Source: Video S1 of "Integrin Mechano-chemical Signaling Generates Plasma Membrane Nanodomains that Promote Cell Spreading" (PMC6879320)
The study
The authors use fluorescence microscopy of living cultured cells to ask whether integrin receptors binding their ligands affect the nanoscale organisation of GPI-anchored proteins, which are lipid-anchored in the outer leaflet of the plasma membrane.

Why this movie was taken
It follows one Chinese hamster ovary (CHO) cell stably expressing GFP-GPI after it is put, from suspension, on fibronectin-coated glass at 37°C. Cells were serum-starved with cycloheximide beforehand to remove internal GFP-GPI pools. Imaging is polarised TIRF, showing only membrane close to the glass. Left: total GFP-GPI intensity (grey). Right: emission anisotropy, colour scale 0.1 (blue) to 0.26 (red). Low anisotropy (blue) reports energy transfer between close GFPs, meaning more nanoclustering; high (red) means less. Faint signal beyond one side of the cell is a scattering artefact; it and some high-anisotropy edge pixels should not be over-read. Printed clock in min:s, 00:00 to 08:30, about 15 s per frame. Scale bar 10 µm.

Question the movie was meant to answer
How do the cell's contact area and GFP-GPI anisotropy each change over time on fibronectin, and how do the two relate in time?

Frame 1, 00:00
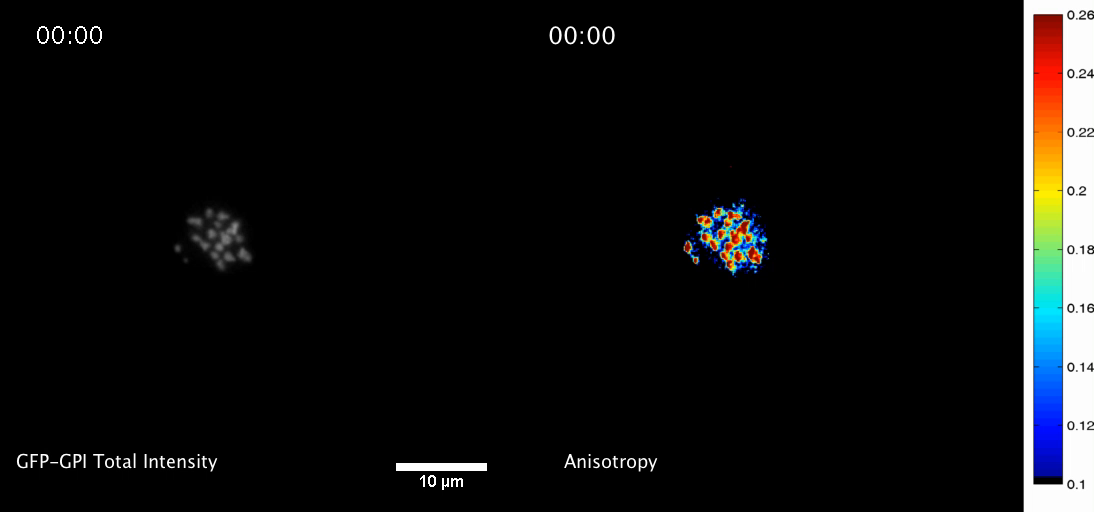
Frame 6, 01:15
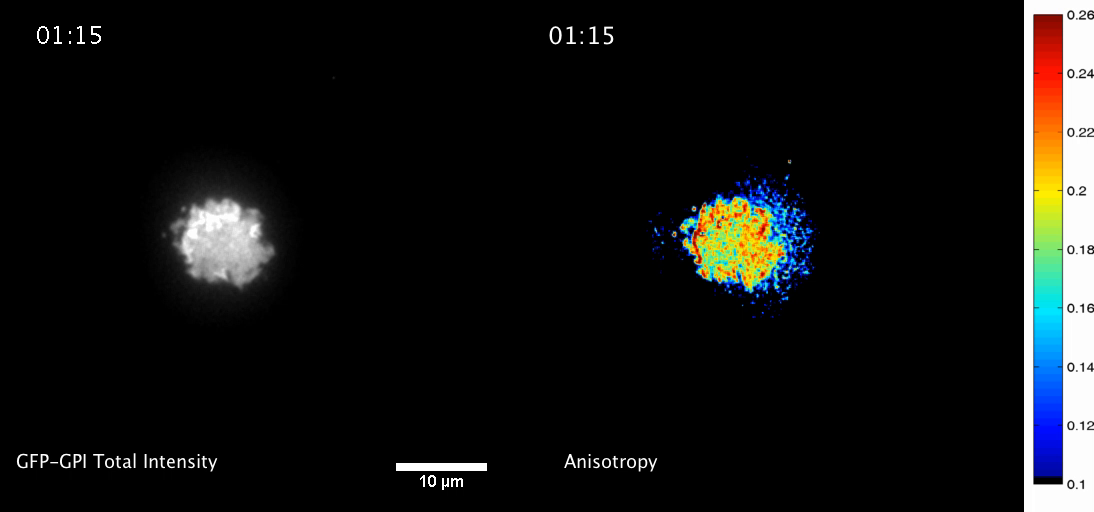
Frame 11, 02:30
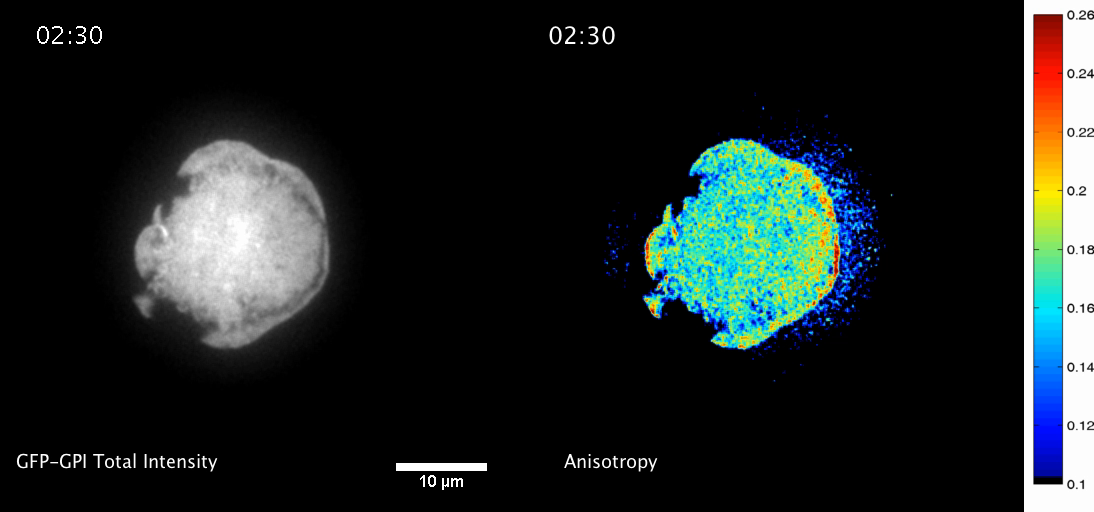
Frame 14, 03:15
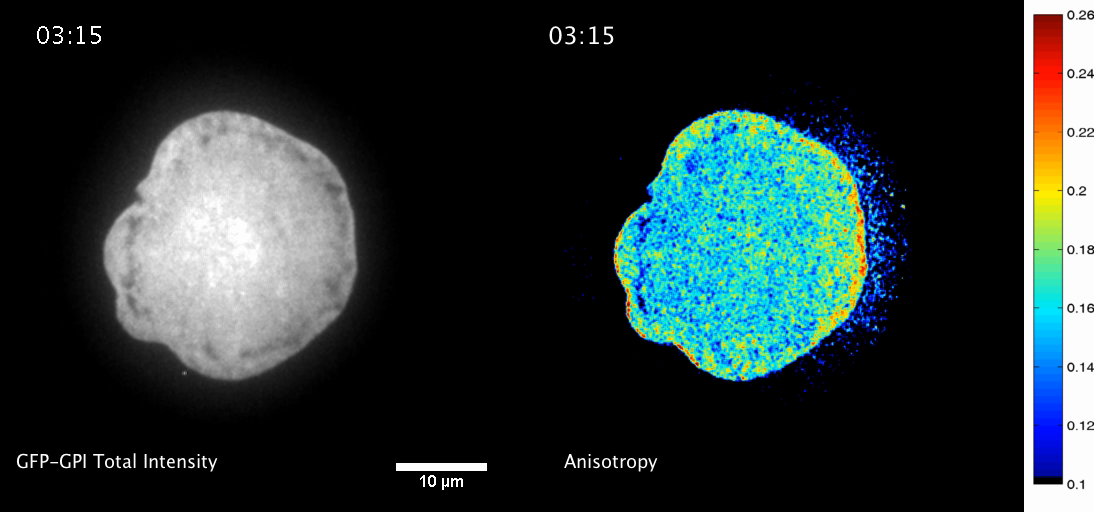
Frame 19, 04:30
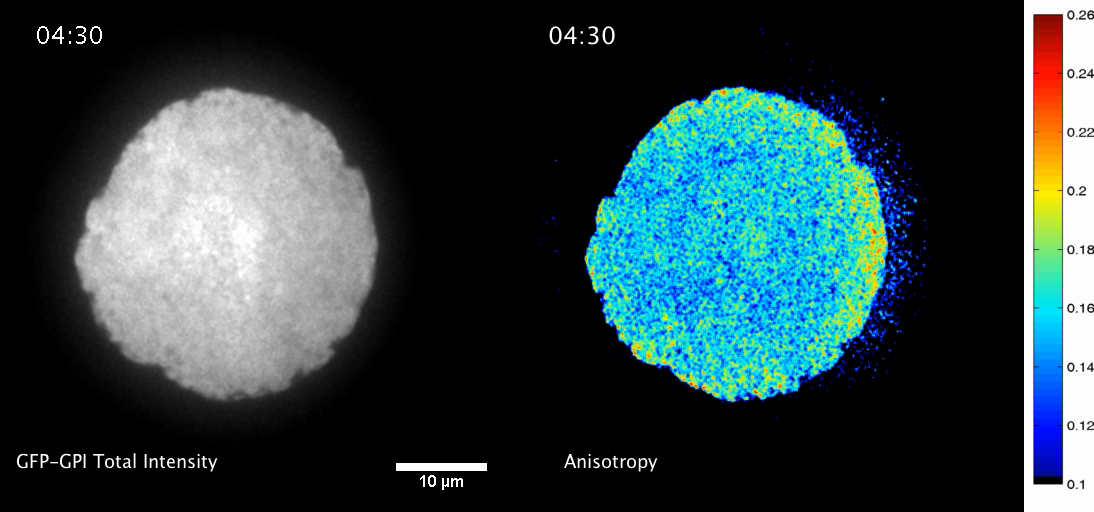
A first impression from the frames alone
Clustering starts centre-first, then new membrane soon matches the interior: a possible switch from local to cell-wide control. From 00:45 to 01:30 anisotropy falls in the middle of the first adhesion while much of its rim and small outlying contacts stay higher, as if older contact clusters first. From about 02:00 the broad new sheets away from the scattering side read close to the interior soon after they appear, apart from edge pixels, although that contact is only seconds old. Local integrin engagement time alone would predict a lasting age gradient. A guess is that early engagement acts locally until a cell-wide signal, or a cortex already prepared for clustering, lets later membrane cluster at once. Alternatives are GFP-GPI diffusing into the sheets, rim folds raising the early edge values, and 15 s sampling hiding a short lag.

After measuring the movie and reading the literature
Clustering mostly tracks clock time, not contact age
In this one cell, surface proteins cluster almost in step across old and new contact for the first three minutes, and the edge lag seen early fades and then returns, so a one-way switch from local to cell-wide control is not supported.

The question was whether GFP-GPI clustering starts in the oldest contact and then switches to cell-wide control. The tests that would decide the mechanism, faster imaging and bleaching of old contact, cannot be run on this movie. What follows concerns one cell.

I converted colour to anisotropy, gave each pixel a contact age, and excluded the scattering side and bright folds. The rim reads about 0.010 above the centre in three of the four early frames claimed, 01:00 to 01:30; at 00:45 the difference is not measurable. From 02:00 to 03:00 newly made contact is indistinguishable from old contact in five of five frames. This equality is approximate: brightness matching or background correction shifts new contact up, to at most +0.006.

The proposed switch does not follow. It requires an effect of contact age early and none later. In frames 5-7 the age effect is zero once edge position and brightness are included, whereas in all later epochs older contact is slightly lower, and from 03:15 to 04:00 new contact reads above old in four of four frames. The edge excess also returns at 03:00 and is present in ten of ten frames sampled thereafter.

The simplest account is a decline that runs nearly in step across the contact, with a small edge offset. Cohorts formed at different times share nearly the same value at frames 9 and 10. Clock time alone explains 86% of the variance between frame-age groups, age alone 10%, and both 89%. The interval without an edge excess coincides with dim, fast sheets, and halo correction restores part of it but not all, so a true brief flattening remains possible.

None of this shows a cell-wide signal. A GPI-anchored probe diffuses at about 1.2 µm²/s in another cell line, fast enough to mix a 2-3 µm sheet within one frame. The source paper's nanopatterns show lower anisotropy near immobile ligand, which argues for local generation that this movie cannot resolve.

The two other movies carry no anisotropy. The published kymograph of a different cell shows an orange rim in P0, a drop across the whole contact at P0-P1, and blue new contact afterwards. The paper therefore plots the pattern without analysing contact age. Global P0-P1 transitions are already known for edge motion. What is left as new is a contact-age analysis of one cell.

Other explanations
1. Local-then-cell-wide switch (first reader), about 10%. For: rim excess in frames 5-7, near zero in 9-12; new-old gap near zero in 9-13. Against: no age effect in frames 5-7, where the switch model needs one; an age effect and new-old gap appear afterwards, the opposite order; rim excess returns in 10 of 10 sampled frames.

2. GPI-protein diffusion equalises new sheets, about 50% as a contributor. For: YFP-GL-GPI D 1.18 µm²/s in COS-7, about 8 µm RMS in 15 s (my calculation). Against: clustering is reported within about 0.5 µm of immobile ligand. Untested here.

3. Prepared cortex or one cell-wide signal, about 35% as a contributor. Nothing in the movie separates it from diffusion.

4. Local clustering that depends on contact age throughout, with a short lag. For: negative age slopes after frame 7 and the gap in frames 14-17. Against: same-age pixels differ by 0.04 between early and late. About 20% as a secondary term.

5. Folds raise the early rim: brighter pixels do read higher early, but the excess survives masking in frames 5-7. Rejected as sole cause.

6. Background causes the fall: halo intensity rises from 5 to about 27 display units, yet the corrected centre still falls from 0.198 to 0.168 between frames 5 and 14. Rejected as sole cause, though it changes the size.

7. Bleaching would raise anisotropy: wrong sign.

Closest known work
PMC6879320 (opened; the source): same experiment, and Fig 2B already plots the same space-time pattern in another cell. Left over: a contact-age analysis of one cell and the return of the edge excess.

PMC2581916 (opened in passages): isotropic spreading has sharp global P0-P1-P2 transitions and spatially uniform P1 edge motion. Same idea of a cell-wide phase change; differs in measuring motility and force, not clustering.

PMC3325267 (opened in passages): GPI-probe diffusion rate in COS-7 cells, the basis of the diffusion rival; not spreading.

PMC9692129 (abstract opening only): neutrophil integrin activation local first, then over the cell; an analogue in another system.

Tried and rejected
A first mask used the wrong panel offset (547 px) and was discarded. Early rim excess re-tested with folds masked and in a matched brightness range: persisted in frames 5-7. Age as the cause of the early rim: no effect in frames 5-7, but a negative slope in all four later epochs. Halo subtraction for rim-centre and new-old, and brightness matching, shift the sheet result slightly towards new contact being higher. Depth-matched test possible in only 3 frames. Left-flank sheets read 0.005-0.008 below old contact in frames 10-12, which may be background. Frames 1-3 not used: few pixels clear of the edge, many at colour-scale ends. Video compression, one cell, 15 s sampling and frame-wide jumps of about 0.004 limit finer claims.

